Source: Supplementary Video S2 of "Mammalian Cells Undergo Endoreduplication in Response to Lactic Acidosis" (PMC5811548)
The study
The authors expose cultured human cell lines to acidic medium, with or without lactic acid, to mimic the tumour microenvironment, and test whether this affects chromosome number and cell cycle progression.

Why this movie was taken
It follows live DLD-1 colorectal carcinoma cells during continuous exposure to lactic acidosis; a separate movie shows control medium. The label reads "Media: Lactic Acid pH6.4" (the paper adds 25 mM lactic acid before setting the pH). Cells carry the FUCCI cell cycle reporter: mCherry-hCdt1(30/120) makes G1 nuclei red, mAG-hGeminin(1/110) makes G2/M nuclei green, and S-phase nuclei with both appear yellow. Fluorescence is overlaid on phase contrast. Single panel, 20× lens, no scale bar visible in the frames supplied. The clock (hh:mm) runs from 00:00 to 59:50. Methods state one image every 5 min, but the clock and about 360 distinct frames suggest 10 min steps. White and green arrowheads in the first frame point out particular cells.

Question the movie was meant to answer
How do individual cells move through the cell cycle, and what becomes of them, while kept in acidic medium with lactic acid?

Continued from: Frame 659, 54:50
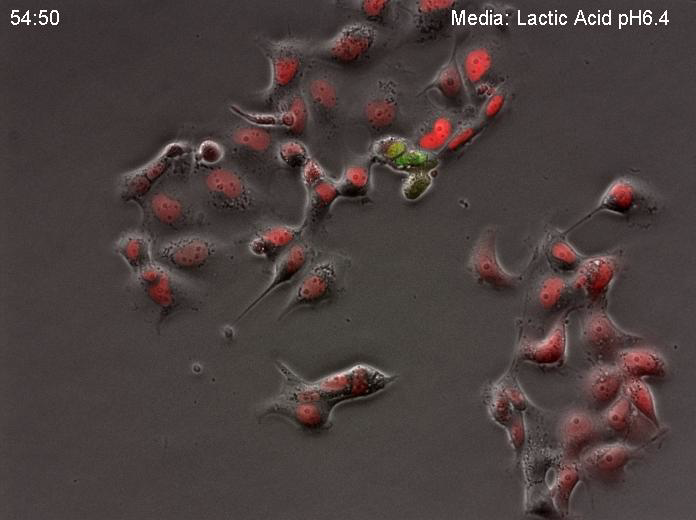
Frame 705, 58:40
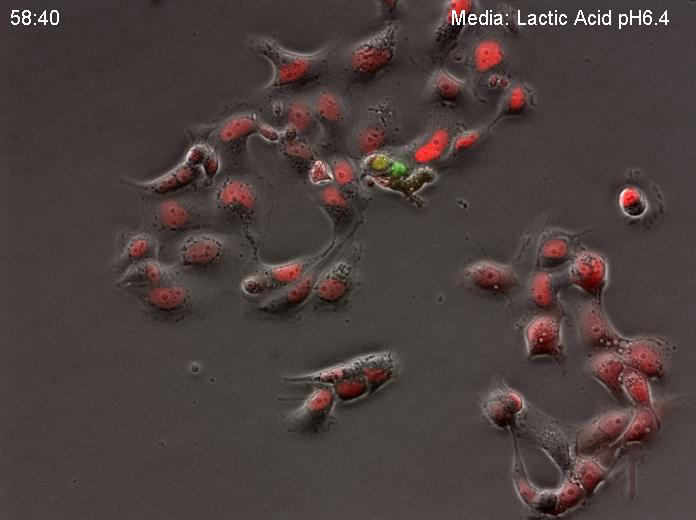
The population remains in its G1-like state: no Cdt1-positive cell regains geminin and no new division is visible. Geminin is now confined to the inner-margin cluster, where it persists in one compact spot beside a mixed, largely stationary nucleus. The cluster's weakly mixed lobe lengthens by 56:40, then branches and turns granular and irregular by 58:40. No daughters separate, so continued cortical contraction in a stalled or failing cell remains likelier than cytokinesis.

Loss of adhesion now affects Cdt1-positive cells too. The tethered cell above the lower island rounds into a bright-edged body by 58:00, losing most of its tether. Without geminin, this is probably detachment or early death, not mitosis. Near the cluster, a small Cdt1-positive cell stays shrunken, bright-edged and granular. By contrast, the sheet cell that contracted at 54:50 re-spreads by about 56:00. At the left corner, the two bodies left by the late mitotic exit bleb, gain a clearer Cdt1 signal and draw together, as expected for cells with active APC/C rather than inert fragments.

Elsewhere, cells pull apart and stretch around widening gaps, so their motility outlasts proliferation.

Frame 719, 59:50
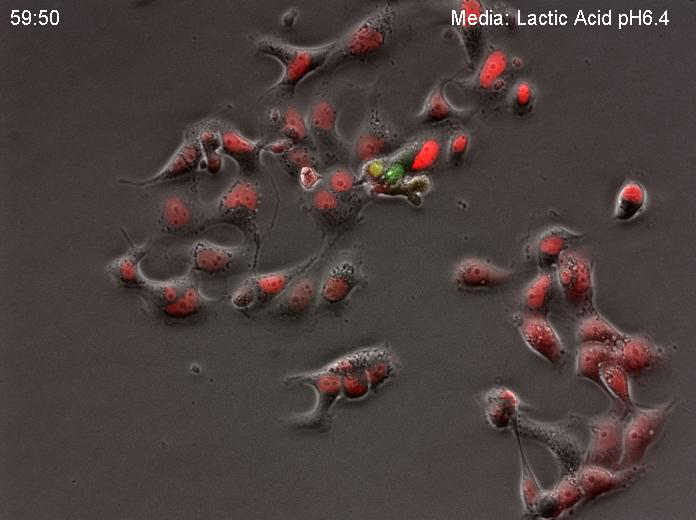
The surviving cells end the movie in the same G1-like state. No Cdt1-positive nucleus regains geminin and none divides in this last 70 minutes, so APC/C-Cdh1 is probably still active in most of them. Geminin remains only in the inner-margin cluster, as one patch beside a stable mixed nucleus, while the granular lobe shortens and reshapes without releasing daughters.

At the left corner, the two small bodies from the late mitotic exit lose much of their bright edge and settle against a spread Cdt1-positive neighbour, with Cdt1 inside both. This favours surviving daughters, though their small size and blebs leave long-term viability open. The detached cell above the lower island stays compact and Cdt1-positive, while others keep migrating.

Overall, most late geminin-positive cells left G2-like states without dividing, probably with replicated DNA, and the minority that entered mitosis took hours to leave it. Showing tetraploidy, or that lactic acidosis caused it, needs DNA measurements and the control movie.

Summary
DLD-1 cells cycle by alternating APC/C-Cdh1, which destroys geminin in G1, with SCF-Skp2, which removes Cdt1 from S phase onward. At 00:00 the population was unsynchronised. At least five cells divided by about 03:20, three in the lower island, in mitoses of roughly one to two hours. Upper-sheet nuclei then passed through S phase by about 15:00, so the medium did not block replication at once. Most lower-island cells, including new daughters, stayed Cdt1-positive to the end.

From about 17:00, and widely by 28:20, geminin-positive cells lost geminin and regained Cdt1 over hours as single, spread nuclei. The large central cell followed by 42:50 and the top-margin cell by 53:30. This fits APC/C-Cdh1 reactivating without mitosis.

A minority spilled geminin through the cytoplasm, probably at envelope breakdown, and contorted for hours. Four apparently left pairs of small Cdt1-positive bodies, after about 2.5, 7.5, 11 and 20 hours. Two touching lower-island cells left mitosis after about five and 20 hours, with products that overlap, and one cluster cell never clearly exited. At 59:50 almost all cells were Cdt1-positive and still motile.

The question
The movie answers this largely. Individual cells entered S phase and became geminin-dominant, but most returned to a G1-like state without dividing. The 22:30 frame shows many geminin-positive nuclei in the upper sheet; by 38:30 most are Cdt1-positive, and by 48:20 and 59:50 nearly all are. The steps at 19:00–22:00 and 41:00–42:50 follow single nuclei through the switch.

Both arrowed cells can be followed, and both took the other route. The white-arrowhead cell kept geminin until envelope breakdown at 22:10 and divided by 24:40. The green-arrowhead cell left G1, gained geminin, broke down its envelope by 28:20 and left two small Cdt1-positive bodies about 11 hours later.

In the pH 7.4 control movie, cells keep dividing for 24 hours and one clear mitosis takes under an hour. In the movie switched from lactic acid to pH 7.4 at 24:00, geminin-positive cells soon enter mitosis and the culture regrows, with some very large nuclei. The block therefore appears at least partly reversible there. Replicated DNA is still inferred, and these single fields cannot separate acid from lactate.

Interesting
First, mitosis seems to lengthen with exposure, from one to two hours at the start to between 2.5 and 20 hours later, with poor rounding. Mitotic swelling depends partly on Na+/H+ exchange, and preventing rounding prolongs mitotic arrest through the spindle checkpoint in other cells (PMC7423972), so acid may weaken swelling. I am fairly sure of the behaviour, but the cause is a guess. Label chromatin and tubulin, measure intracellular pH, and inhibit Mps1 or the exchanger.

Second, the lower island's corner cell lost geminin and never clearly regained Cdt1, yet stayed motile, and the dim cell beside it did likewise (dark cells at 38:30 and 48:20). They could have lost reporter expression or protein synthesis, or be holding Cdt1 low through continued degradation. I am moderately sure of their identity. Stain endogenous Cdt1 and geminin, and measure translation.

Third, dark granules build up around nuclei late: they cover about 3% of the perinuclear zone at 15:00–20:00 and about 6% by 58:00, with no such rise over 24 hours in the control. They could be lysosomes or lipid droplets; flattening or focus could also expose them. Confidence is low to moderate. Use LysoTracker and BODIPY staining alongside control medium.

